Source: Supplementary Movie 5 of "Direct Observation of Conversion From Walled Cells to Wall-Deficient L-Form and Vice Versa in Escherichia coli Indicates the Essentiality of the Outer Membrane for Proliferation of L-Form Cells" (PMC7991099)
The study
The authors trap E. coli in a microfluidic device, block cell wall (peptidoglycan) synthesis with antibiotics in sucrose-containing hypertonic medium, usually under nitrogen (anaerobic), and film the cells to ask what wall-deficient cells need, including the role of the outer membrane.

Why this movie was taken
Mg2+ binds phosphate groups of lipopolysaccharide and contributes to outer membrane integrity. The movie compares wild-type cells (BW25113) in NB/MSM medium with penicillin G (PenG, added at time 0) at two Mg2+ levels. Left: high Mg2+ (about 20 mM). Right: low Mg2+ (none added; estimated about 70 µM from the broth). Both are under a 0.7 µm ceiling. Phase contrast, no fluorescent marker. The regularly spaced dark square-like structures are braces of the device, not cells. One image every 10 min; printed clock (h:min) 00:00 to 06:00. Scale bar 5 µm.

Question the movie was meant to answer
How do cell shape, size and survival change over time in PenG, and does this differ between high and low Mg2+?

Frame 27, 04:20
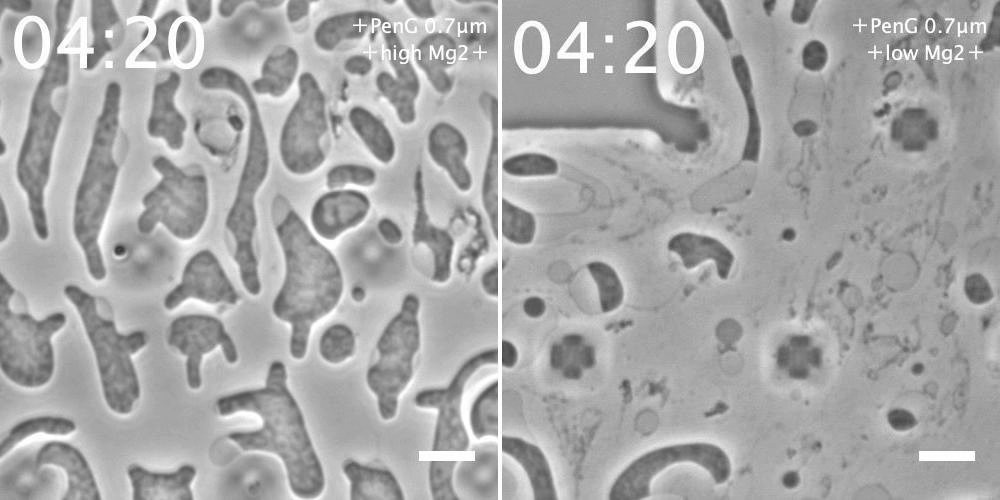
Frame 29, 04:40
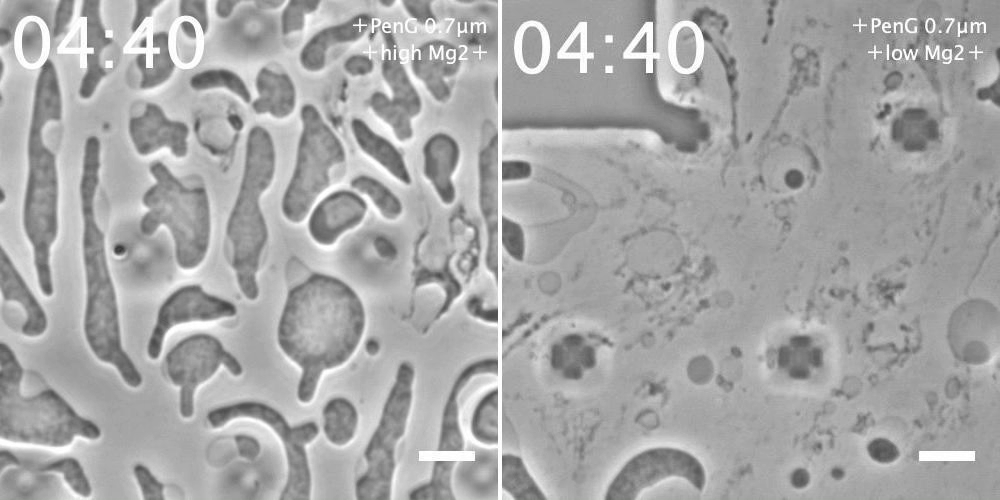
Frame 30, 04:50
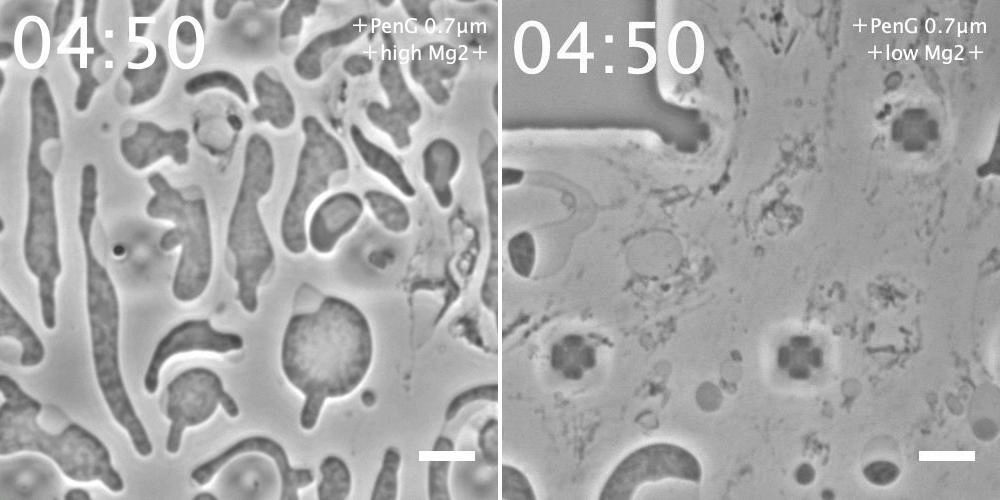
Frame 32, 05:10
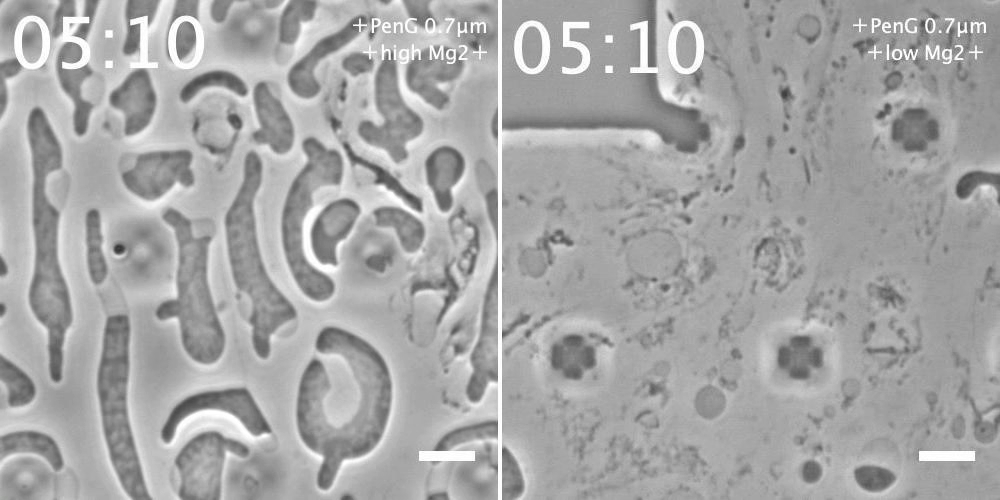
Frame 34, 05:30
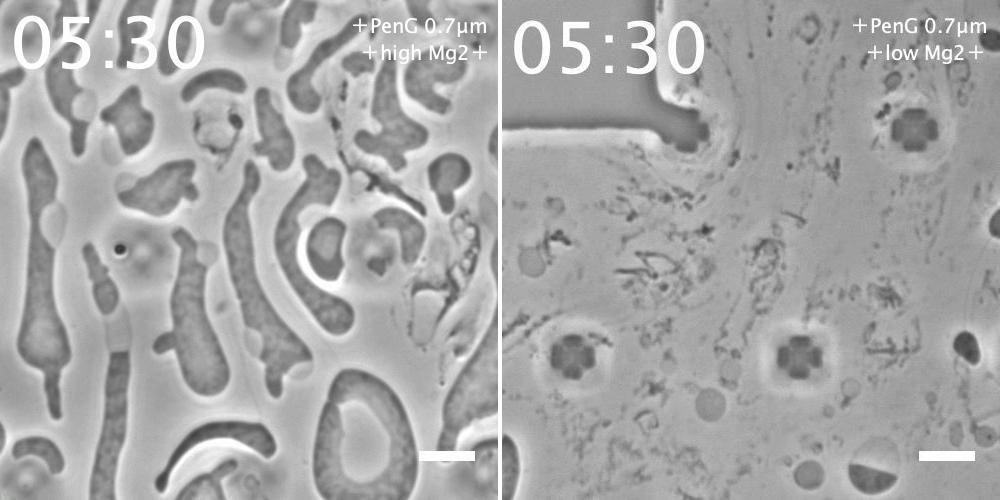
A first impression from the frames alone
A clear periplasm-like cap sinks inward and becomes an almost closed internal cavity. Frames: the protruding clear cap of frames 28-30 is replaced by an inward pocket. The cytoplasm forms a C at frame 32, its lips touch by frame 33, and the cavity enlarges through frame 34 with a seam left at the mouth. Inference: excess inner membrane buckles inward while the outer membrane resists further bulging, giving a possible route from periplasm to vacuole. The old wall leg stays opposite the opening throughout. Closure is not shown because the seam persists as the cell leaves.

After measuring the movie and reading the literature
Clear pocket hollows out a wall-less bacterium
In five wall-less E. coli squeezed under a low ceiling, a clear pocket at the cell edge extended inward until the cell body looked like a horseshoe or ring around a clear space, but in none of the five was the space shown to seal off as a vacuole.

Untested first: these movies have no membrane or periplasm marker and no depth, so what fills the cavity is inferred, and whether it seals and why it forms cannot be tested here.

Penicillin-treated E. coli loses its wall but keeps two membranes. One large flattened cell in high Mg2+ shows a clear cap at its edge (frames 28-30). At frame 31 the cap is still outside and continuous with an inward pocket; at frame 32 the cytoplasm is a C; by frame 33 its lips meet, and a seam remains as the cell leaves. The observation is real.

Measurements in this cell refine it. The cavity grows 3.0, 17.1, 21.2, 26.3 µm2 over frames 31-34, against a cap of 3-5 µm2, so the cap did not simply sink. The outline continues to expand (67.0 to 86.8 µm2, frames 31-33) while projected cytoplasm stays at 63-66 µm2. That fits poorly with an outer membrane that generally resists bulging. Brightness across the mouth falls from 214 to 120 between frames 32 and 34: no gap is resolved, but fusion is not shown.

Four more independent cells form horseshoes or rings, in 2 of 5 other movies. Video 1's anaerobic 0.7 µm panel is the same recording and is not counted. Sampled frames of Videos 4, 6 and 12 show only wide-mouthed pockets and crescents. Sealing is shown in 0 of 5 cells.

Is the space periplasm? Probably (75%). A line-bounded space at the mouth is clear in 3 of 5 cells. Two cells were followed to lysis: in one, cap and cavity persist as one bounded body; in the other the ring bursts and only a smaller bounded body remains. Grey level does not discriminate, and neither does rim brightness: I first read the main cell's modest rim (193-207) as evidence, but rims in the repeats reach 183-255. In one repeat the pocket begins where a neighbour's bleb touches.

In 1 of 5 cells a central oval appears separate from the edge pocket and joins it ten minutes later, suggesting a two-origin route; another cell shows a plain tunnel. I give it 15%.

The source paper describes and plots enlarged periplasm, but its time points stop before this event, and Fig 1B shows one repeat cell without comment. Work cited in PMC7264237 had inferred that E. coli giant-protoplast vacuoles arise from plasma membrane by endocytosis, with an early connection. What is left as new is a filmed candidate intermediate in five selected cells.

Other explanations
(1) External medium enclosed by a curled cell, about 15%. For: grey like medium, lips touch, bright rims in repeats. Against: starts as a line-bounded cap (main cell), and 1 of 2 lysing cells leaves a bounded body.
(2) A true vacuole pinched off the periplasm, about 10% as the end state. For: no gap resolved from frame 34. Against: seam and notch persist; 0 of 5 cells shown to pinch off; a sub-resolution slit is possible.
(3) A central lumen forms first and the edge pocket then joins it, about 15%. For: 1 of 5 cells, Video 1 aerobic 0.7 µm, where at 06:10 a rimmed central oval is separated from the pocket by a darker band (profile 194, dip 124, then 198) and at 06:20 they are continuous; main cavity jumps from 3 to 17 µm2 between frames. Against: the 1.1 µm cell shows a tunnel without a separate oval; 10-min frames; the link may lie out of plane.
(4) Phase-contrast shade-off: under 3% for the cavity (sharp edge, notch, C shape), likely for part of the pale centre before it.
(5) Focus or display change: unlikely, neighbours in the same frames do not change.

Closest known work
Nearest opened: PMC7264237 (passages). It cites work on giant E. coli protoplasts whose vacuole membrane has plasma-membrane but not outer-membrane proteins and is everted, from which origin by endocytosis of the plasma membrane, with an early connection, was inferred; it also reports a large periplasmic space in Lelliottia amnigena because the outer membrane expands faster. Same: Gram-negative wall-less cells, inner-membrane-derived inner space, early connection. What is left as new: only the filmed horseshoe/ring intermediate in 5 flattened E. coli cells, with area accounting in one; sealing is not shown.
PMC7582836 (opened, passages): review repeating the everted-membrane inference.
PMC7991099 (opened): source.
Abstracts only: PMC9500057 (actinomycete L-forms engulf external material by invagination; Gram-positive), PMC5123018 and PMC3368840 (Listeria L-form internal vesicles, reproductive); PMC6642908 (Deinococcus spheroplast sizes).

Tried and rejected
Grey level as proof of periplasm: rejected. Rim/halo brightness as proof: rejected after measuring the repeats, whose rims reach 183-255. Automatic survey of enclosed clear spaces: crashed on frame 32; frame 28 values (163-246) mix cells and medium unlabelled and are not used. Fixed-threshold cavity areas (frame 31) leaked into pale cytoplasm; replaced in a check. A check crashed part way; its frame 31 outline is not used. Video 1 to follow the same cell longer: same crop. Video 1 anaerobic 0.7 µm as a replicate: rejected, same recording. No high/low Mg2+ comparison was made for this event.

